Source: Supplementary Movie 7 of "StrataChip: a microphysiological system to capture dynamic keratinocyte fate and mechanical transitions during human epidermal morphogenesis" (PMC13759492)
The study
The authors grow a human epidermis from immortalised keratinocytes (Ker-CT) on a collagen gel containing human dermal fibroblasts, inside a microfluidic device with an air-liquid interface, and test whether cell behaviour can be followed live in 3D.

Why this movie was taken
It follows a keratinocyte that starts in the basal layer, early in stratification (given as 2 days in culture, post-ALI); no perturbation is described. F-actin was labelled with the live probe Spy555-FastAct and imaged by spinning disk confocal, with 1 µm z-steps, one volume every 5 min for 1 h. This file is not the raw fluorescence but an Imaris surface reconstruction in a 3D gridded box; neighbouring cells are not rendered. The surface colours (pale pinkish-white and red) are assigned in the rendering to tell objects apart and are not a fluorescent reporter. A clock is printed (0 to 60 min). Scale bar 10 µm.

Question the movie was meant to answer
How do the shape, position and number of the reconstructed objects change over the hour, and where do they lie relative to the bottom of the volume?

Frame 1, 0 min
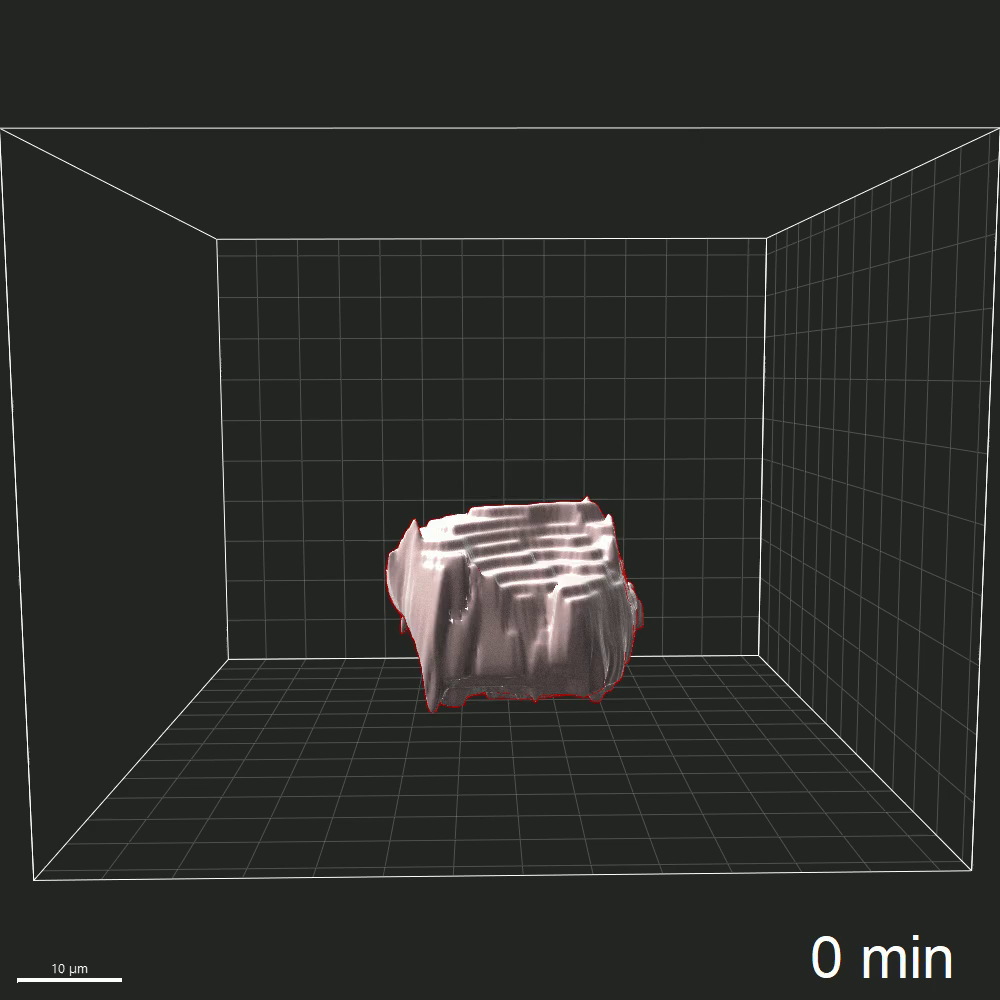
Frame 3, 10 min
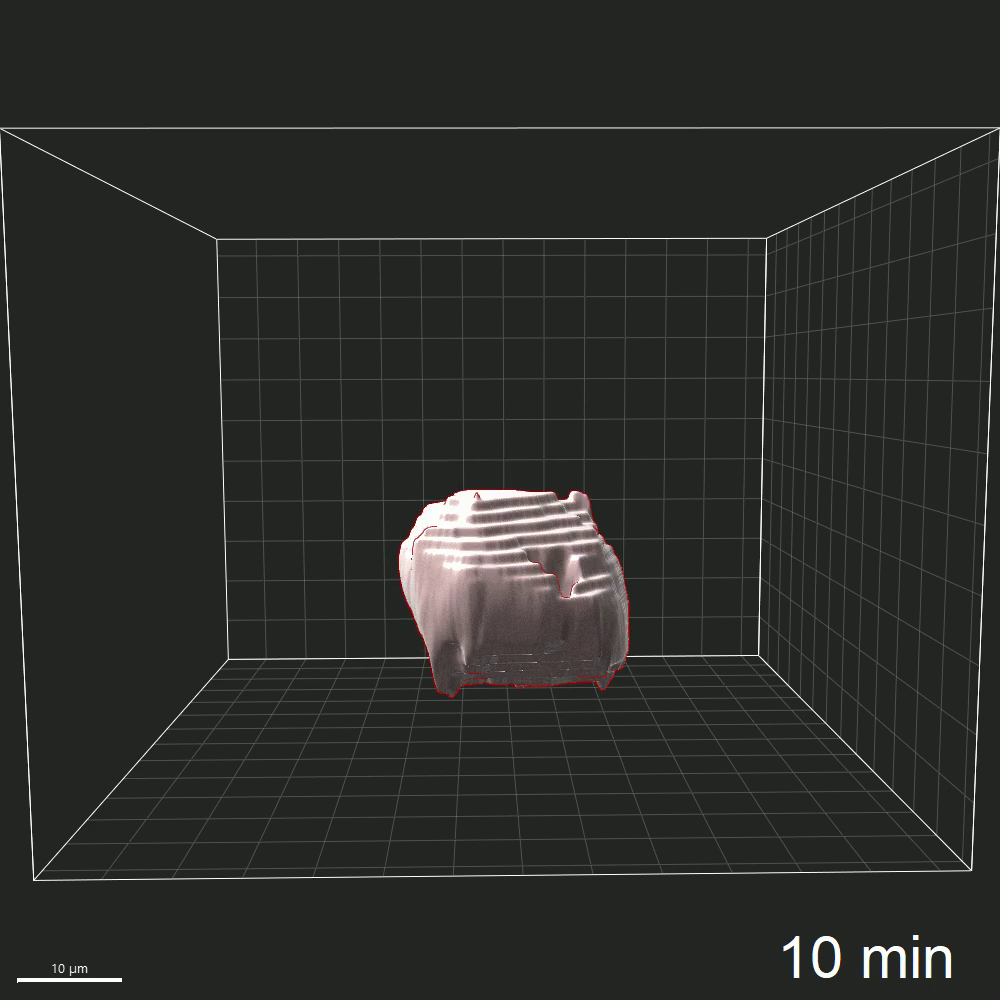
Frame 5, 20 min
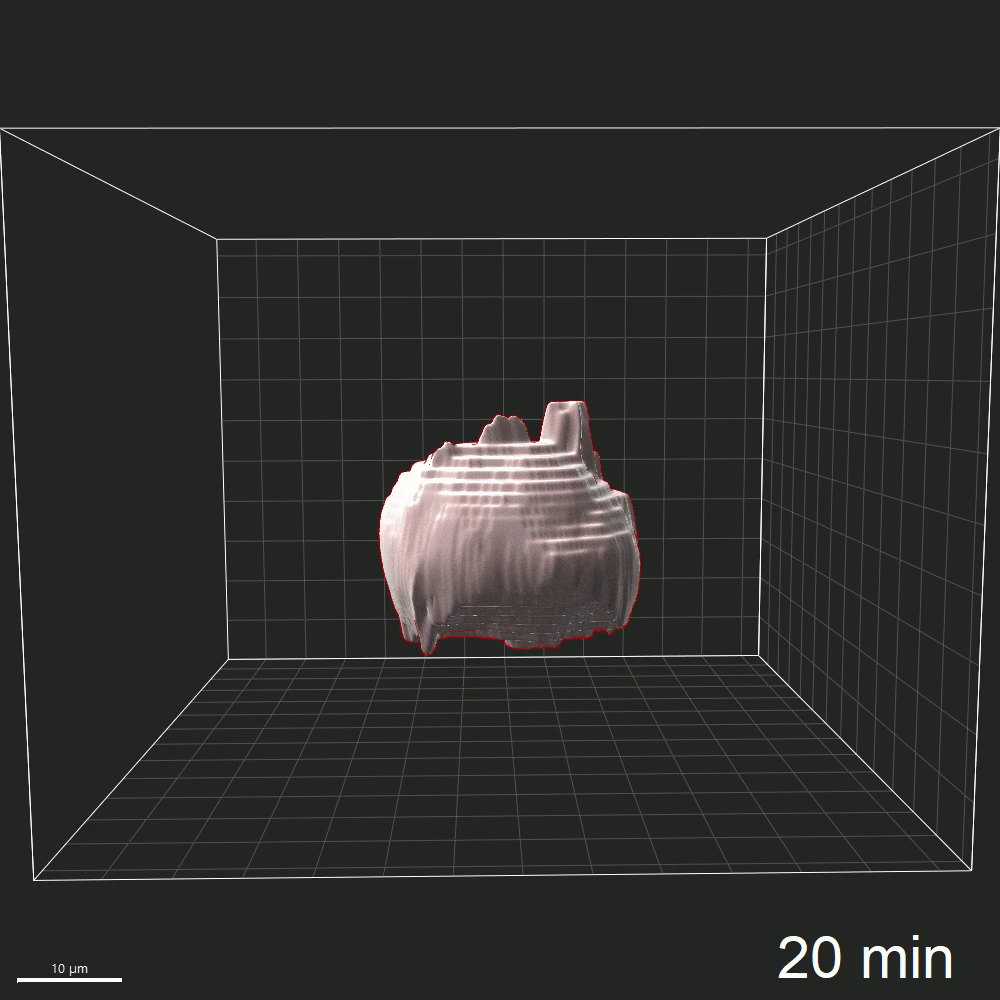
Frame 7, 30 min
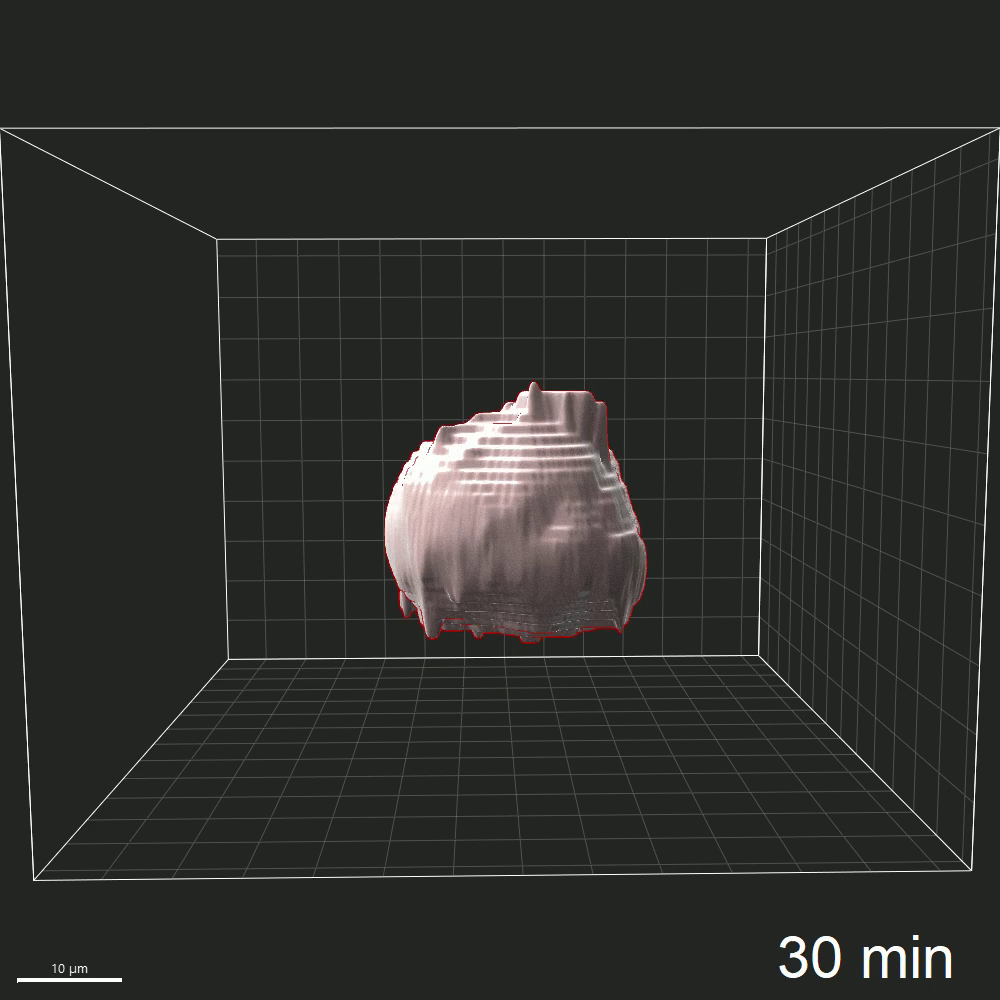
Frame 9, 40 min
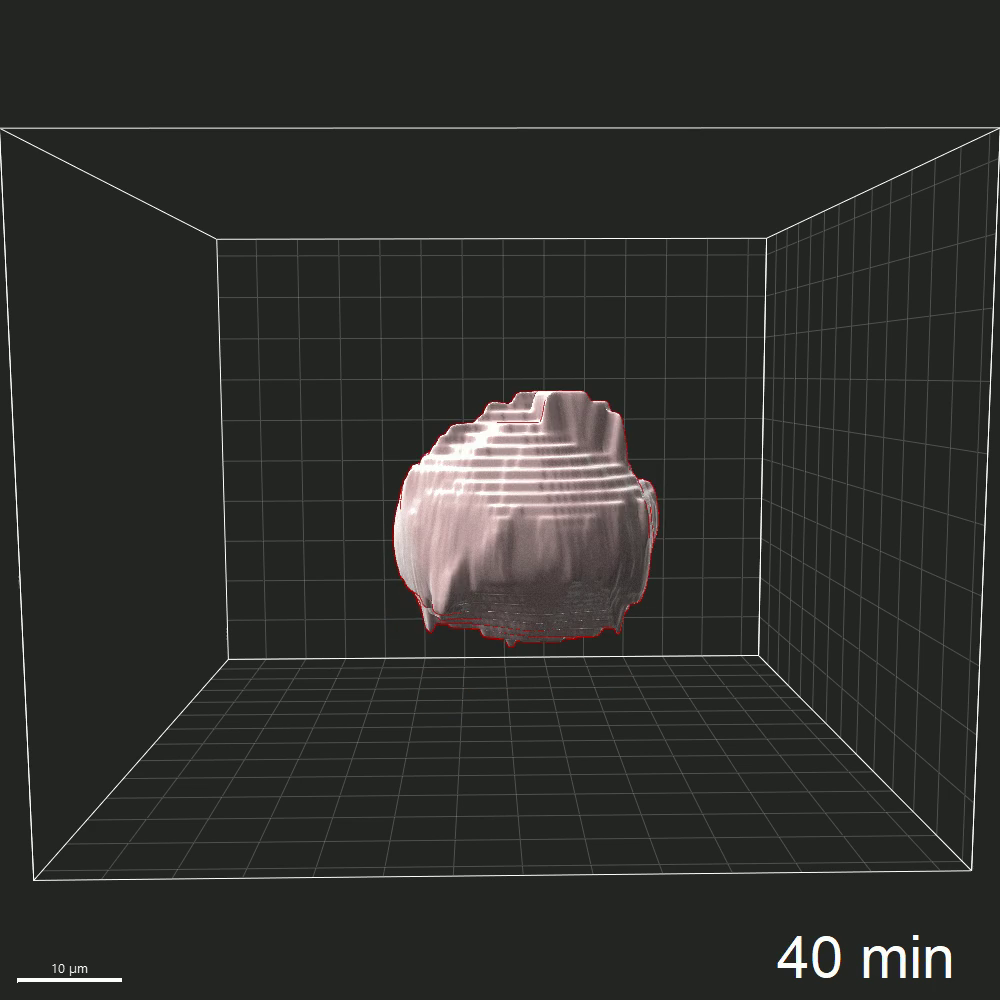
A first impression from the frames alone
One basal foot recurs through mitosis and ends on the daughter that stays low, a possible adhesion memory. Seen: a small downward foot recurs at the same outer lower corner in nearly every volume from 0 to 60 min (blunted at 50 min). It lies on the lower lobe at 45 min and the lower daughter at 55-60 min. The opposite side is lost from the base: one outer foot recedes by about 40 min, and that side's underside slopes clear of the base at 45 min. Notes on the raw F-actin section (Supplementary Movie 6) also place bright actin feet at one corner of the lower daughter. Known: rounded mitotic cells can keep residual integrin attachments that influence division orientation and respreading. Inference: uneven release from the matrix before anaphase may decide which daughter remains basal. No adhesion marker is present, and a bright spot under one corner could be segmented into the object repeatedly.

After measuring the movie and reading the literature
Dividing skin cell: no single anchoring foot
In the one dividing human skin cell filmed, a small bump under the corner of the future lower daughter does recur, but the opposite corner carries a similar bump until the cell splits, so this movie gives no evidence that one lasting anchor decides which daughter stays at the bottom.

The decisive tests cannot be run here: there is one division, no adhesion or membrane marker and no perturbation. What can be tested is whether one corner of the cell is special before it divides, and the count says it is not clearly so.

In the reconstruction a small left-corner bump is detected in 13 of 13 frames, and the low daughter is on that side. That part of the observation stands, although two left feet coexist at 30 min, the lowest left point jumps at 45 min, and the 50 min peak is blunt. The opposite corner also carries a bump in 8 of the 9 frames before the cell becomes two-lobed. At 40 min, when the first reader has it receding, the two ends differ by 2 px. The right side leaves the base between 40 and 45 min, when the two lobes appear. At one volume per 5 min, uneven release is not seen to precede division, so it cannot be said to decide it.

The bumps are small: at most about 1.3 µm below mid-base, near the 1 µm z-step. The raw F-actin section shows 50-60 basal puncta per frame, and neighbours' undersides carry knobs. Segmentation used cortical actin. The simplest inference is that the surface follows common basal actin at cell edges; this was not shown directly. In the section, the steadier punctum is near the right edge (13 of 13 frames, about 0.8 µm movement), ending under the cleft and neighbour.

Several measurements limit this reading. The left bump does persist locally. The raw lower daughter has bright left-corner actin at 50-60 min. The left corner's 4-6 µm shift is not unusual, since 9 of 24 control puncta shift at least 19 px. Base height in the two movies agrees only to 20 min, so the section may not map simply onto the reconstruction. A closing actin-poor gap under the mother is one section and is not claimed.

The source paper reports only that one daughter keeps matrix contact; Fig. 4b could not be viewed, and Supplementary Figure 5 shows other layers. The general idea is established: asymmetric β4-integrin-tethered basal processes in intestinal organoids, and basal endfeet that predict telophase correction in mouse epidermis.

Verdict: the recurring bump is seen; its early one-sidedness is not; adhesion memory is untested, and the idea is already known elsewhere.

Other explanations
1. Persistent matrix adhesion biasing the daughter that stays basal: about 8%. For: left bump 13 of 13 frames; such tethers are known elsewhere. Against: right bump 8 of 9 frames before cleavage; asymmetry first clear at 45 min, with division; steadier raw punctum on the right. Untested: adhesion, cause, more divisions.
2. Real corner foot or junction bottom, retained but without influence on fate: about 20%. For: local persistence. Against: two left feet at 30 min and a position jump at 45 min.
3. A single fixed matrix-side spot repeatedly segmented into the cell: about 7%. For: small range of x. Against: bumps on both sides; no labelled matrix to test it.
Outcome rival, not exclusive of these: oblique division with the right neighbour's base under the upper daughter. Seen at 45-60 min in the section; cause or consequence is untested.

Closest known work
Nearest: PMC5702049 (passages opened). In intestinal organoids an F-actin-rich, β4-integrin-tethered basal process persists through metaphase, and most asymmetrically placed processes go to the daughter nearer the crypt base, predicting displacement of the untethered one. Same idea; different tissue, with markers and many divisions. 
PMC6959978 (passages opened): in mouse epidermis the apical daughter's retained or lost basal endfoot predicts planar or perpendicular correction. Same contact-position link, but after anaphase and about the upper daughter. 
PMC7614879 (passages opened): retraction fibres as memory of interphase shape. 
PMC4949487 (passages opened): mitotic focal adhesions control furrow shape and spindle tilt. 
PMC12324399 (passages opened): basal area loss, rosettes and daughter reinsertion. 
PMC10104879 (passages opened): reduced matrix adhesion in mitosis. 
PMC4783901 (abstract only): oblique and perpendicular mitoses in human skin equivalents. 
Left as new: only a pre-anaphase corner contact predicting the basal daughter in human epidermis, which this movie does not show.

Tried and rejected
Withdrawn after controls: (a) "the foot fades before the split": true only against mid-base level; the local bump persists. (b) "the corner slides, so it is no anchor": 9 of 24 control puncta move at least 19 px. (c) One-sided closure of an actin-poor gap under the mother, 12.2 to 5.3 µm from 20 to 40 min: seen, but one section, and other gaps of 5-11 µm occur elsewhere in the band, with ownership unknown. (d) "height in Movie 7 is partly drift": raw base rises 7.8 µm, but Movie 7 stops following after 20 min. 
Other limits: first silhouette mask captured grid lines, replaced; 50-60 min relief uses a rough colour split; raw puncta were hand-linked, while a strict linker kept 11 of 49; the automatic tracker can switch puncta (control shifts up to 62 px); registrations left and right of the cell differ by 4 px in x and 8 px in y.

